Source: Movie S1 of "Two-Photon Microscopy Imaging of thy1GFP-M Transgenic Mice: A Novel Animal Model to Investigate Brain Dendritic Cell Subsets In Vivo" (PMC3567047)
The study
The authors use in vivo two-photon fluorescence microscopy through a cranial window over the cortex of living adult thy1 GFP-M mice. This line was engineered to express green fluorescent protein (GFP) in about 10% of neurons, but its first description mentioned a few unidentified fluorescent mononucleated cells in the brain. The authors look for GFP-positive cells that are not neurons, follow them over time, and then type them with antibodies in fixed tissue.

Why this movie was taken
It is part of the basic in vivo description of such cells, here at the level of the pia mater, at the brain surface. No experimental treatment is described for this recording. Green is GFP. The caption does not say what the red/orange signal is; in some other mice of the study a red dye labelled blood vessels or plasma, but this is not confirmed here. Single panel; each frame is a maximum intensity projection of optical sections 2 µm apart. A clock at top left runs from 0 to 55 min; 56 frames, so about 1 min apart. Scale not given.

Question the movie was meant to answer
How do GFP-positive non-neuronal cells at the pial level behave over about an hour, in shape and in position?

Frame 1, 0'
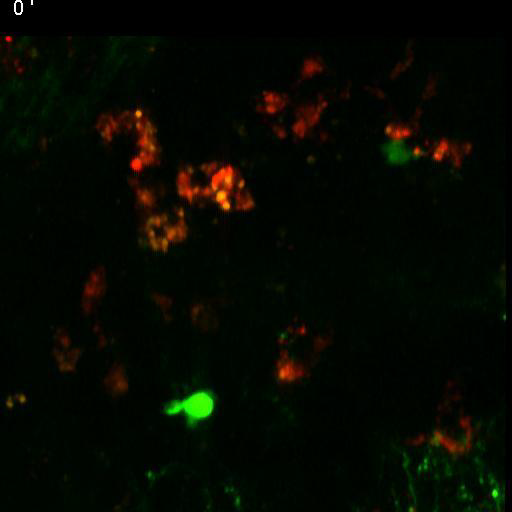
The field is the pia mater, the thin membrane on the cortex, where resident macrophages and patrolling leukocytes share a space threaded by vessels just above the neuronal processes of layer 1. In thy1 GFP-M mice the transgene labels a sparse set of neurons, and fine, beaded GFP-filled neurites at the edges of the field are probably their dendrites or axons reaching the brain surface. The recording asks whether GFP-positive cells that are not neurons stay put here, as resident cells would, or change shape and travel.

One such cell stands out: a compact, intensely GFP-filled body with a tapering process on one side and a fainter, blunt bulge beneath. It has no dendrites or axon, and this polarised outline would suit a crawling leukocyte, though one frame cannot tell a leading protrusion from a trailing tail. Mouse T cells naturally express Thy1 [PMC6497726], which makes a lymphocyte possible, but the usual Thy1 transgene cassette lacks the gene segments needed for expression outside neurons [PMC3227596]. GFP here may therefore reflect leaky expression in some other leukocyte, and shape alone cannot type the cell. A second, dimmer rounded GFP-positive body lies against granular clusters of the other signal, and may express less GFP or sit partly outside the imaged depth. Those clusters, some surrounding dark centres like unlabelled nuclei, look like vesicle-packed phagocytes, possibly pial macrophages holding dye or autofluorescent material; their identity is unconfirmed.

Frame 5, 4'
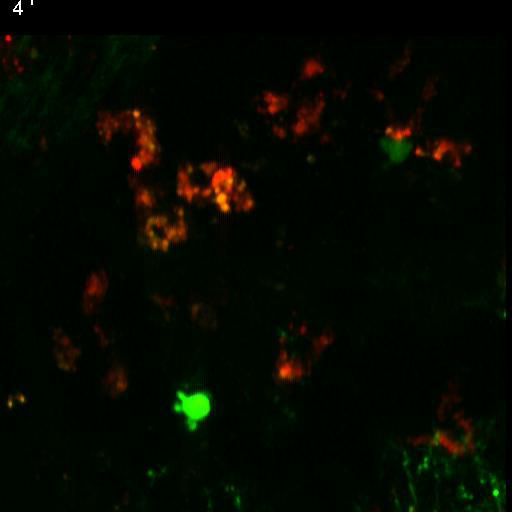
The bright GFP-positive cell is remodelling its edge within minutes while its body stays almost in place, so it is probing its surroundings more than crawling. Its long process shortens steadily toward the body, drawing its knobbed tip down to a small bud. By 2' a second, finger-like protrusion has grown from the same side, and by 4' the blunt bulge beneath has become a distinct small lobe. Turnover this fast probably reflects local actin assembly pushing out new protrusions while actomyosin contraction or actin disassembly withdraws the old one.

The polarised outline I read as suiting a crawling cell was therefore short-lived: the cell now has several competing protrusions and no settled front. This fits a motile leukocyte pausing to sample, but also a resident macrophage or dendritic cell.

The dimmer GFP-positive cell changes from rounded to wedge-shaped against its granular neighbour, perhaps also reshaping. The granular clusters hold their positions, as resident phagocytes would.

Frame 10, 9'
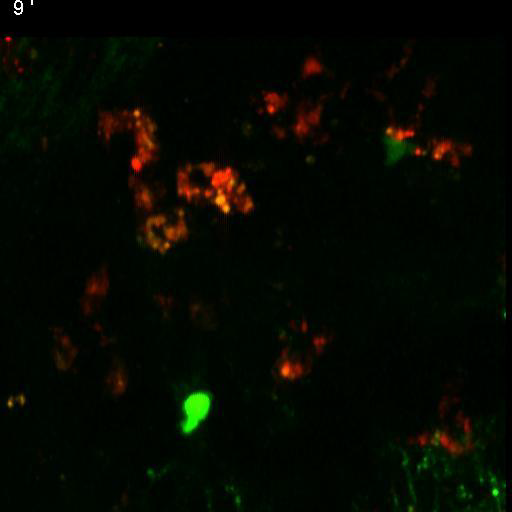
The bright GFP-positive cell has settled its competing protrusions in favour of one and regained a single axis. It withdraws both side processes by about 6', while the small lobe beneath the body grows into a bent, knob-tipped process that is longest near 7'. By 9' this process is shorter but much thicker, and the body tapers into it. Cytoplasm is probably being pushed into the winning protrusion by cortical contraction, as front and rear polarity builds up. The body has barely moved, so this is repolarisation without net travel so far; the process could become a leading front or be withdrawn like the others.

The dimmer GFP-positive cell is now more convincingly alive and reshaping: it extends a blunt lobe away from its granular neighbour around 6' to 7', then draws it back by 9', keeping its contact site. Shape dynamics are thus shared by both GFP-positive cells, while the granular clusters stay anchored, which argues against tissue drift as the cause.

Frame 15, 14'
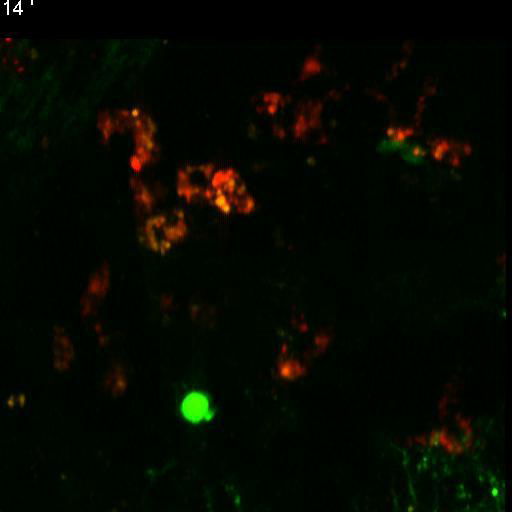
The bright GFP-positive cell abandons the protrusion it seemed to have chosen and rounds up, so the polarity I described at 9' was another transient bias, not a commitment to crawl. Its thick process shortens to a thin spike by 11' and is nearly absorbed by 13'. A bulge meanwhile appears on a neighbouring side, and by 14' the body is almost spherical with one small bud there. Even cortical actomyosin tension probably pulls the cell round, with the bud a new actin-driven protrusion or a pressure-driven bleb. The body stays essentially in place, so the cell is surveying locally or pausing.

The dimmer GFP-positive cell does the opposite: from 11' it stretches along its granular neighbour toward the next cluster, and by 14' has two lobes joined by a narrow waist. Its GFP now reaches the granule between the clusters, suggesting that it is shifting cytoplasm forward along them. This could begin real displacement, since the clusters themselves remain fixed, but contact in projection does not prove touching.

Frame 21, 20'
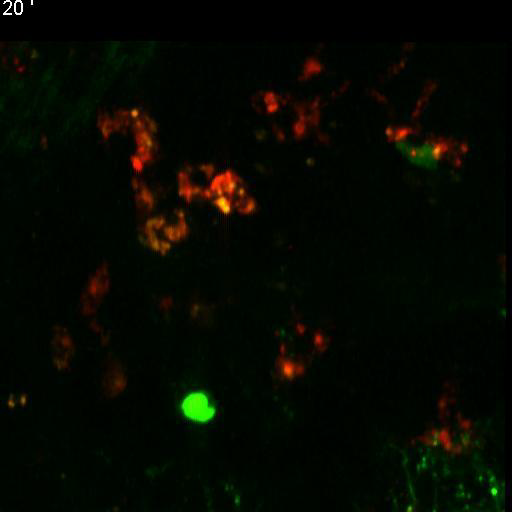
The dimmer GFP-positive cell now takes what looks like a crawling step, so the forward shift I suspected at 14' becomes real displacement. Its front lobe fills while the rear lobe thins from 15' to 17'. The waist then disappears, and by 20' the cell is a crescent whose bulk lies against the second granular cluster while a narrowing tail still trails toward the first. The rear edge has followed the front rather than staying behind, and the cell's centre has advanced by roughly a third to half its length, while the clusters keep their places. This sequence fits amoeboid movement: actin probably extends the front, and myosin contraction squeezes the cell contents forward and peels the rear away. The clusters, or a vessel or fibre beside them, may guide its path.

The bright GFP-positive cell stays put but enlarges its bud, which sharpens by 17', thickens at 18' and becomes a broad lobe beside a notch by 20'. Lasting six minutes makes a simple bleb less likely, since blebs usually retract within a minute or two [PMC4632591], and favours an actin-supported protrusion.

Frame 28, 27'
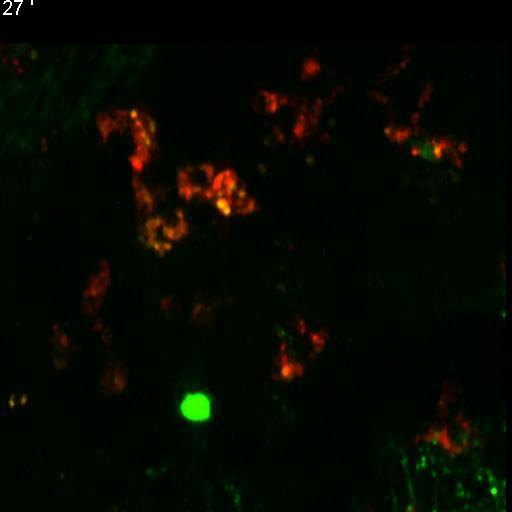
The bright GFP-positive cell again swaps one protrusion for another and then rounds up in place, so it keeps probing without crawling. Its lobe narrows to a thin spur around the notch at 21', as a pointed process starts on the opposite side, and merges into the body at 22', when that process is longest. The new process is a nub at 23', barely a corner at 24' and 25', and gone by 27'. Front polarity probably flips briefly before cortical contraction wins.

The dimmer cell pulls in its tail and is a compact body against the second granular cluster by 22' to 23', which completes its step. It then shrinks to about a third of its earlier visible area by 27', yet the part still visible keeps its brightness until 26'. A cell losing GFP would dim as a whole, so it is more probably sliding under the granules or out of the imaged depth.

At 25' only, two cell-sized GFP-positive bodies appear between the bright cell and the neurites, with a third, much fainter one farther along. They may be leukocytes carried through an unmarked vessel, or one moving cell caught in successive optical sections. Either would suggest that some GFP-positive cells circulate.

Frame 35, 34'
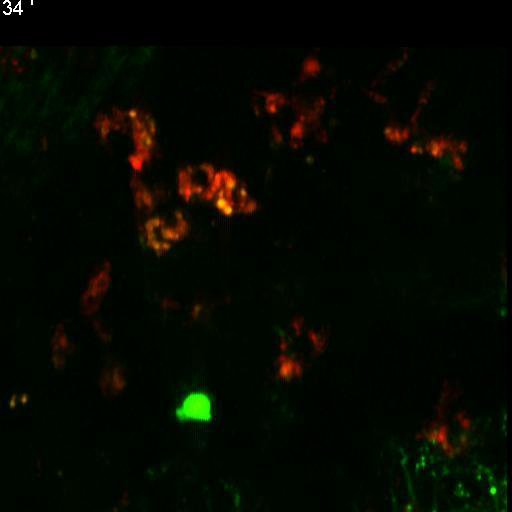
The bright GFP-positive cell resumes probing from its rounded state, but with smaller, briefer protrusions, and its body still does not travel. A short spike appears at 29' on the side facing the large granular clusters, broadens into a bud by 30' and is absorbed by 32'. The cell then flattens on the opposite side, with a small corner there from 32' and a distinct bud at the other end of that edge by 34'. Cortical tension probably keeps most of the cell round while local actin assembly, or brief pressure-driven blebs, breaks through at changing sites. The spike lasted too briefly to tell these apart.

The dimmer cell's GFP patch shrinks among the second cluster's granules and is lost there by about 32'. As it fades, a new, fainter GFP patch appears on the far side of the same cluster from 29' and grows by 34', most of a cell diameter farther on. The dimmer cell has therefore probably passed beneath or through the cluster and is emerging beyond it, only partly within the imaged depth; a different GFP-positive cell there cannot be excluded. Death or loss of GFP would not produce this handover. The clusters remain anchored.

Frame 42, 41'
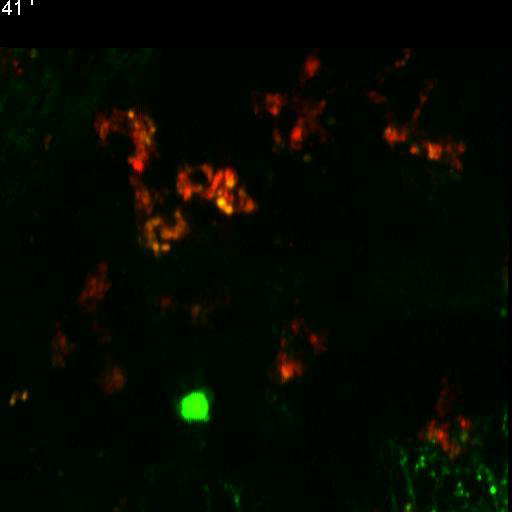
The bright GFP-positive cell withdraws its last clear protrusion and enters its quietest phase so far, still without leaving its site. The bud broadens into a short point at 35', shrinks to a nub at 36' and is absorbed by 38'. From then to 41' the cell stays compact, with slight corners along its edge and one faint, thin spike at 40' that is almost gone a minute later. Cortical actomyosin tension is probably dominating while new actin-driven outgrowth is weak or very local. Because protrusions have returned after earlier rounding, this is more likely a pause than death, and the cell neither fragments nor loses GFP. A faint fringe facing the granular clusters might be thin, GFP-poor membrane, but glow from so bright a cell could look the same.

The GFP patch on the far side of the second granular cluster grows into an oblique band along the granules by 36' to 38', then fades by 40' and is gone at 41'. If this is the dimmer cell, it passed the cluster and then left the imaged depth, while the clusters kept their positions. Nearly the same position after 41 minutes favours a resident or tethered state for the bright cell, but does not identify its type.

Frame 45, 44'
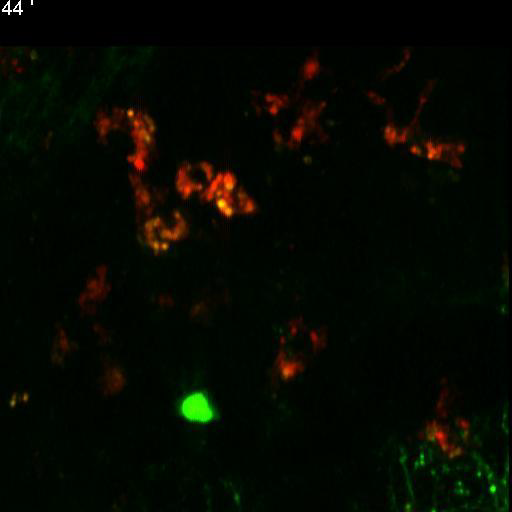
The bright GFP-positive cell ends its quiet phase and starts a new protrusion, which supports reading the rounding up to 41' as a pause rather than death. The slight corner on its side facing the neurites sharpens at 42', becomes a small, distinct nub by 43', and by 44' has broadened into a blunt lobe that merges smoothly with the body, giving the cell a lopsided, tapering outline.

Local actin assembly probably starts the nub, and cytoplasm then fills its base; a pressure-driven bleb is still possible at this short duration. The opposite edge has not advanced, so the cell is extending rather than crawling, and as with earlier lobes this one may yet be withdrawn.

The granular clusters keep their places and the dimmer cell does not reappear. The contrast between a restless outline and a fixed site therefore persists, as expected of a cell sampling its surroundings locally.

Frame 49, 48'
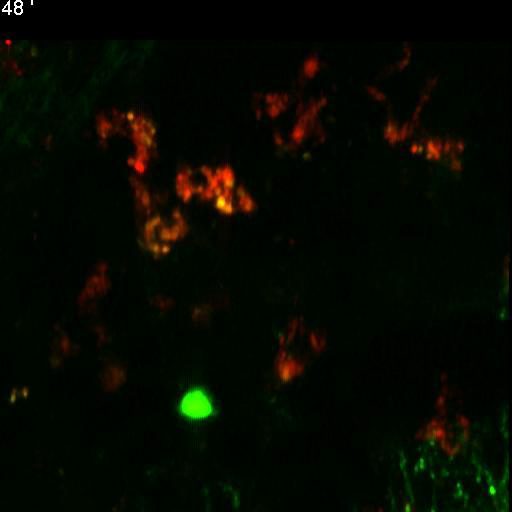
The bright GFP-positive cell withdraws the lobe it was building toward the neurites and probes in other directions, so that lobe was another brief trial rather than the start of crawling. By 45' a thin spike extends on the side away from the neurites while a peak rises toward the granular clusters. The spike's base widens at 46', making the cell nearly triangular. The spike is then blunted by 47' and absorbed by 48', whereas the peak lasts until 47', beside a shallow notch, before subsiding into a low dome.

Two outgrowths at once suggest that local actin assembly sites compete without one front becoming dominant, and that cortical contraction then rounds the cell again. The quick spike could also be a bleb or a retraction fibre, but the body stays in place.

The granular clusters stay anchored, though granules shift within two of them; a small depth change could explain this as well as vesicle movement. The dimmer cell does not reappear.

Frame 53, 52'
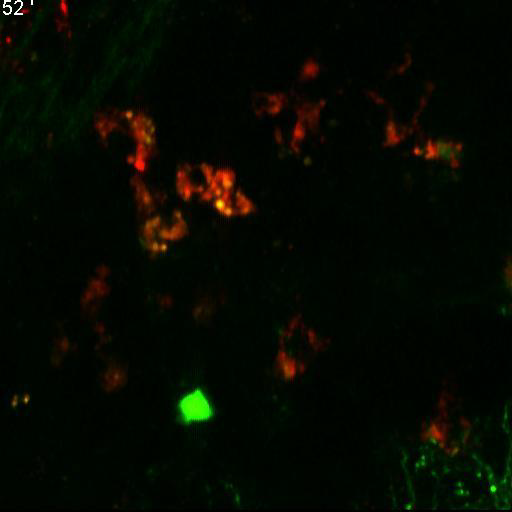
The bright GFP-positive cell breaks out of its rounded state at several points at once, then favours one only briefly, so it is still probing without crawling. A peak and two small corners rise at 49' and make the cell star-shaped by 50'. By 51' the side away from the neurites carries a single pointed spike while the other points subside. At 52' the spike is gone and the cell is angular, with a peak toward the granular clusters and a low corner opposite. Separate actin assembly sites probably compete for shared actin and membrane, while cortical contraction withdraws the losers within a minute or two. The body keeps its site.

In the granular cluster farthest across the field from the bright cell, a faint GFP signal spreads beside the granules from 49' and a compact patch stands among them at 52'. The patch appears in the same minute that the granules of several clusters change pattern and the neurites dim together, which points to a step in the imaged depth. That step probably brought a GFP-positive cell lying there into view, perhaps the one lost earlier; its active arrival cannot be inferred.

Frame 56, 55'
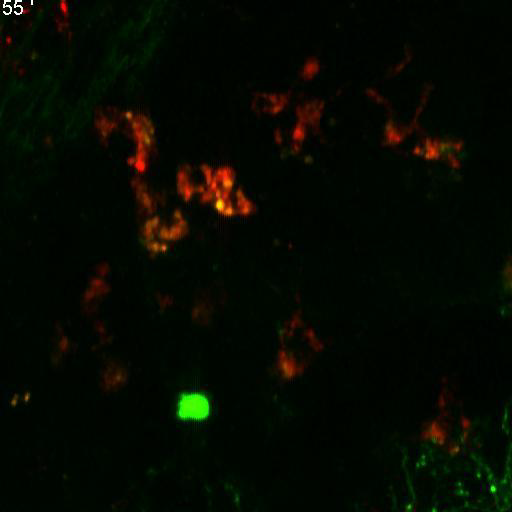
The bright GFP-positive cell turns the low corner on its side away from the neurites into one more short-lived protrusion, then fills in around it. By 53' the corner is a small knob on a narrow neck. By 54' it has thickened into a blunt lobe while the peak toward the granular clusters subsides, and by 55' the lobe has merged into a broad, flat side, leaving the cell boxy. Cytoplasm probably flowed into the knob as its neck widened; actin assembly or a bleb could have started it. The body edges slightly that way, too little to call crawling.

The GFP patch in the far granular cluster persists to 54' but is mostly lost by 55', leaving faint traces. Its loss, unlike its sudden appearance, comes while the surrounding granules keep their pattern, so the cell there was probably moving or reshaping rather than just falling out of focus. One frame of loss is weak evidence, and its arrival remains unproven.

Over the hour, the bright cell keeps reshaping at one site, whereas the dimmer cell crawled before vanishing: two behaviours, possibly of different cell types or states.

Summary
The pia holds granule-filled cells, probably macrophages, that keep their positions for 55 minutes while at least two GFP-positive, non-neuronal cells behave differently beside them. The bright cell constantly remodels its edge: it withdraws a long process (0' to 4'), favours one protrusion (7' to 9'), rounds up (14'), builds a broad lobe (20'), goes quiet (38' to 41'), then probes again (42' to 55'). Local actin assembly probably pushes protrusions out and cortical contraction withdraws them, so no front lasts and the body centre stays within about a sixth of its diameter of where it began. The dimmer cell reshapes against a granular cluster, stretches along it (11' to 14'), advances to the next one by 20' and pulls in its tail by 23'. It then shrinks from view by 32' while a fainter GFP patch grows on the far side of that cluster (29' to 38') and fades by 41', so it probably passed the cluster before leaving the imaged depth. GFP seen in the same cluster at 52' appears together with a field-wide depth step. The stable clusters show that the earlier changes are cellular rather than sideways drift.

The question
The pial GFP-positive cells change shape within a minute or two, but differ in position. The bright cell forms and withdraws processes on several sides without net travel: compare 0' (long process), 14' (round with a bud), 34' (flattened), 44' (lobed) and 55' (boxy). The dimmer cell both reshapes and crawls, stretching between clusters at 14', reaching the second by 20' and probably showing again beyond it at 34' to 38'. The movie answers clearly for the bright cell and partly for the dimmer one, whose path in depth is hidden by projection. Two cells cannot represent the population, and nothing here identifies cell type.

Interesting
First, the bright cell repeatedly protrudes without travelling. It may be tethered, or lack stable polarity, while sampling its surroundings. The behaviour is clear; the cause is a guess. Blocking integrins or chemokine receptors during imaging, with a membrane label to separate blebs from actin-supported protrusions, would test this.

Second, the dimmer cell crawls along the granular clusters and probably past one. These may be phagocytes that guide it or exchange signals with it, or both may follow a vessel or fibre. I am fairly sure of the crawling to 23', less sure that the later far-side patch is the same cell, and unsure of contact. Deeper stacks with labelled vessels and collagen, macrophage depletion, then staining the same site for CD3, CD11b and CD206 would help.

Third, two cell-sized GFP-positive bodies and a fainter third appear only at 25'. They may be circulating leukocytes, or one cell caught in successive sections. Another recording of this study follows a GFP-positive cell inside a vessel, so circulation is plausible, but confidence is low from a single frame. Faster single-plane imaging with plasma dye would show whether such cells flow in vessels, and blood flow cytometry would check for GFP-positive leukocytes.

